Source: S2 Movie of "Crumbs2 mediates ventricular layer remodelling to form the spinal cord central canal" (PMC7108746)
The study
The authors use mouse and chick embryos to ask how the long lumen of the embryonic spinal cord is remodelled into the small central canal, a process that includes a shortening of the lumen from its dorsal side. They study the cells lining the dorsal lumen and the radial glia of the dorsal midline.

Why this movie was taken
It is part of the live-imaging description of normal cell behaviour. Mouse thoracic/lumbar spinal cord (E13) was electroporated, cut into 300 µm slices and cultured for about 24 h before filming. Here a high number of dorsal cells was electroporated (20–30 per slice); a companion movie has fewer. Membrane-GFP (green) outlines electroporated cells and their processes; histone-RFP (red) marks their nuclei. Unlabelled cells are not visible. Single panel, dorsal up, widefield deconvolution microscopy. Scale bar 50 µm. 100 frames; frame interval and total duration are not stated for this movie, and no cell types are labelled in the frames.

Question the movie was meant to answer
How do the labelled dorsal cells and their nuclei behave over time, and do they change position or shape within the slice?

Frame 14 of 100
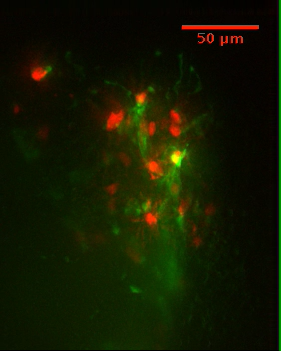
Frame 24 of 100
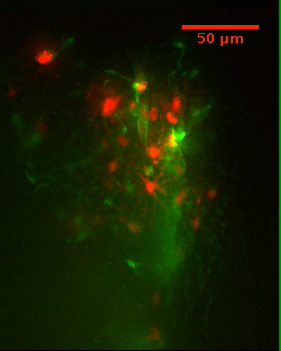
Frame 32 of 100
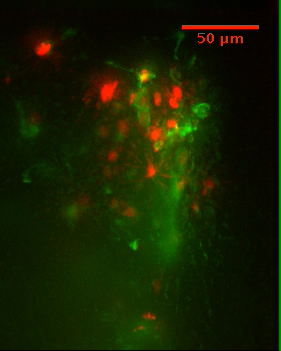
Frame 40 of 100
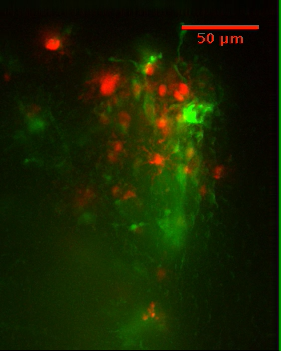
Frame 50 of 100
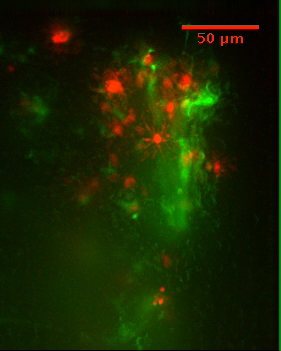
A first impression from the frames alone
A membrane-GFP body changes shape, gains an RFP core, then loses most of its GFP. Frames: a small crescent- to Y-shaped membrane-GFP body follows what looks like one smooth path through the movie. A bright spot appears in it at about 43-46, it is star-shaped with an RFP-overlapping core at 71, the RFP and GFP parts partly separate at 77, and by 97-100 mainly a small RFP body is left. The notes treated much of this as debris. Established: GFP is generally quenched in acidic compartments more readily than many RFPs. Inference: this may be engulfed material being digested, which would also explain why phagocyte-like bodies carry RFP with little GFP. Focus change or two overlapping objects could mimic it.

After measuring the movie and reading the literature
Green debris fades while faint red remains
In one place in one cultured slice of mouse embryonic spinal cord, a labelled fragment lost its green glow while a faint red glow remained there, which could mean it was being digested inside another cell, although no test for that was possible and it cannot be shown to be the green body seen at the start.

What the claim most needs is missing: a phagocyte marker, an acidity test, z data and a second clear case. None can be had from this file, and the second movie with both labels did not supply the repeat (0 of 2 collapsing cells). What follows is one object in one slice.

The first reader saw one small membrane-GFP body that gains a red core and then loses its green. Frame by frame it is a sequence of objects. For about 34 frames the body carries GFP and almost no RFP. It has a forked front and a thin trailing filament and changes outline constantly, so a neurite tip or a phagocyte process is as plausible as debris. Its dorsal travel is mostly slice drift. The red core is not born within it: from frame 36 a blurred red spot sits beside it, and the two overlap, part and overlap again. Between 59 and 68 the green is too diffuse to follow; then GFP at the red spot climbs from 15 to 73. Steady digestion of one body would not do that; meeting objects and focus change would, and the authors report cells moving in and out of focus.

The ending is firmer. From frame 78 a compact red body and a green sphere lie side by side. At frames 93-97 GFP at one spot falls from 21 to 0.4, while weak red there stays at 22-30 and persists to frame 100, after the compact body has moved away. The red residue is twice as strong as the strongest spot in a local null. Bleaching is excluded, and simple defocus should dim both colours. Yet at 91-93 the sphere overlaps the compact red body and has shifted, so the residue might have been shed by that body. GFP also rose at 91 before the final drop, and across the movie automatic flags for green gain (8) match those for loss (7).

The labels are GFP-GPI and histone-RFP; eGFP quenches in acidic phagosomes while a stable red protein persists. That makes engulfment and acidification my leading explanation for the last step only, at 0.4. The frame interval is not stated; 16 h in S3A suggests about 10 min, an uncertain inference.

The paper neither marks nor, in the passages returned, discusses the object. S1 shows a cell rounding, shedding green and leaving a red core, but green returns.

Conclusion: green loss with red retained is seen once; its cause is untested. It is at most another example of known biology.

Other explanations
(a) Meeting objects and focus change, f36-92. For: red starts as a blurred neighbour, green and red reorder, GFP rebounds about fivefold (15 to 73), and the authors say mouse cells move in and out of focus. Likelihood 0.85 for this middle part. For the last fade, one object going out of focus should dim both colours and does not; 0.2.
(b) The residue is a red fragment shed by the compact red body, or lying at another depth, while the green part leaves or disperses. For: the two cannot be separated at f91-93, and the position shifts. Against: weak green sits at the residue at f93-94 and fades there. Likelihood 0.25.
(c) Apoptotic fragmentation, GFP membrane shed from a chromatin core, without engulfment. For: the S1 right cell looks like this; ragged edges at f67-82. Against: no clear green fragments leave in the last fade, apart from a small faint spot to the left at f91-100. Likelihood 0.2; overlaps (b).
(d) Identity of the first body: growth cone or neurite tip 0.4, microglial or macrophage process 0.3, debris 0.3. No marker tests this.
(e) Bleaching or display scaling: rejected, green rises elsewhere.

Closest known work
Nearest: PMC11024195 (opened; epHero). Tandem mCherry-eGFP bait in microglial phagosomes: eGFP quenches, mCherry stays, and acidification inhibitors prevent the ratio change. Same: green lost, red kept. Differs: marked bait and phagocytes and a true tandem; here two separate proteins, so R/G is not a pH ratio.
PMC7612538 (opened; CharON, Drosophila): after engulfment GFP quenches as a pH-activated signal rises, maximal acidification about 25 min. Differs: purpose-built reporter, marked macrophages, fly.
PMC4553390 (opened): zebrafish spinal microglia take up killed neurons and AnnexinV fluorescence disappears, 'conceivably degraded'. Differs: laser-killed neurons, marked microglia.
PMC9674339 (opened): zebrafish microglia engulf apoptotic neurons by branches.
PMC3989586 (search abstract only): rat embryonic spinal cord slice imaging.
Left as new: only a single unmarked example in mouse embryonic cord slice.

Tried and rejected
Single smooth path: rejected; the red spot is a separate neighbour and green identity is lost at f59-68. Core arising inside at f43-46: it is a neighbouring spot coming into overlap. Bleaching: rejected. RMS radius as focus test: 5.2-6.2 px, limited by the 11 px disk, given no weight. Automatic scan of 80 red tracks of at least 12 frames: 7 loss flags (corrected from 6) and 8 gain flags, so green gain is as common as loss; the flag here follows the compact red body, not the residue. Column glare and linking errors were not excluded and none was vetted, so none counts as a repeat. Automatic green track after f94 is noise.

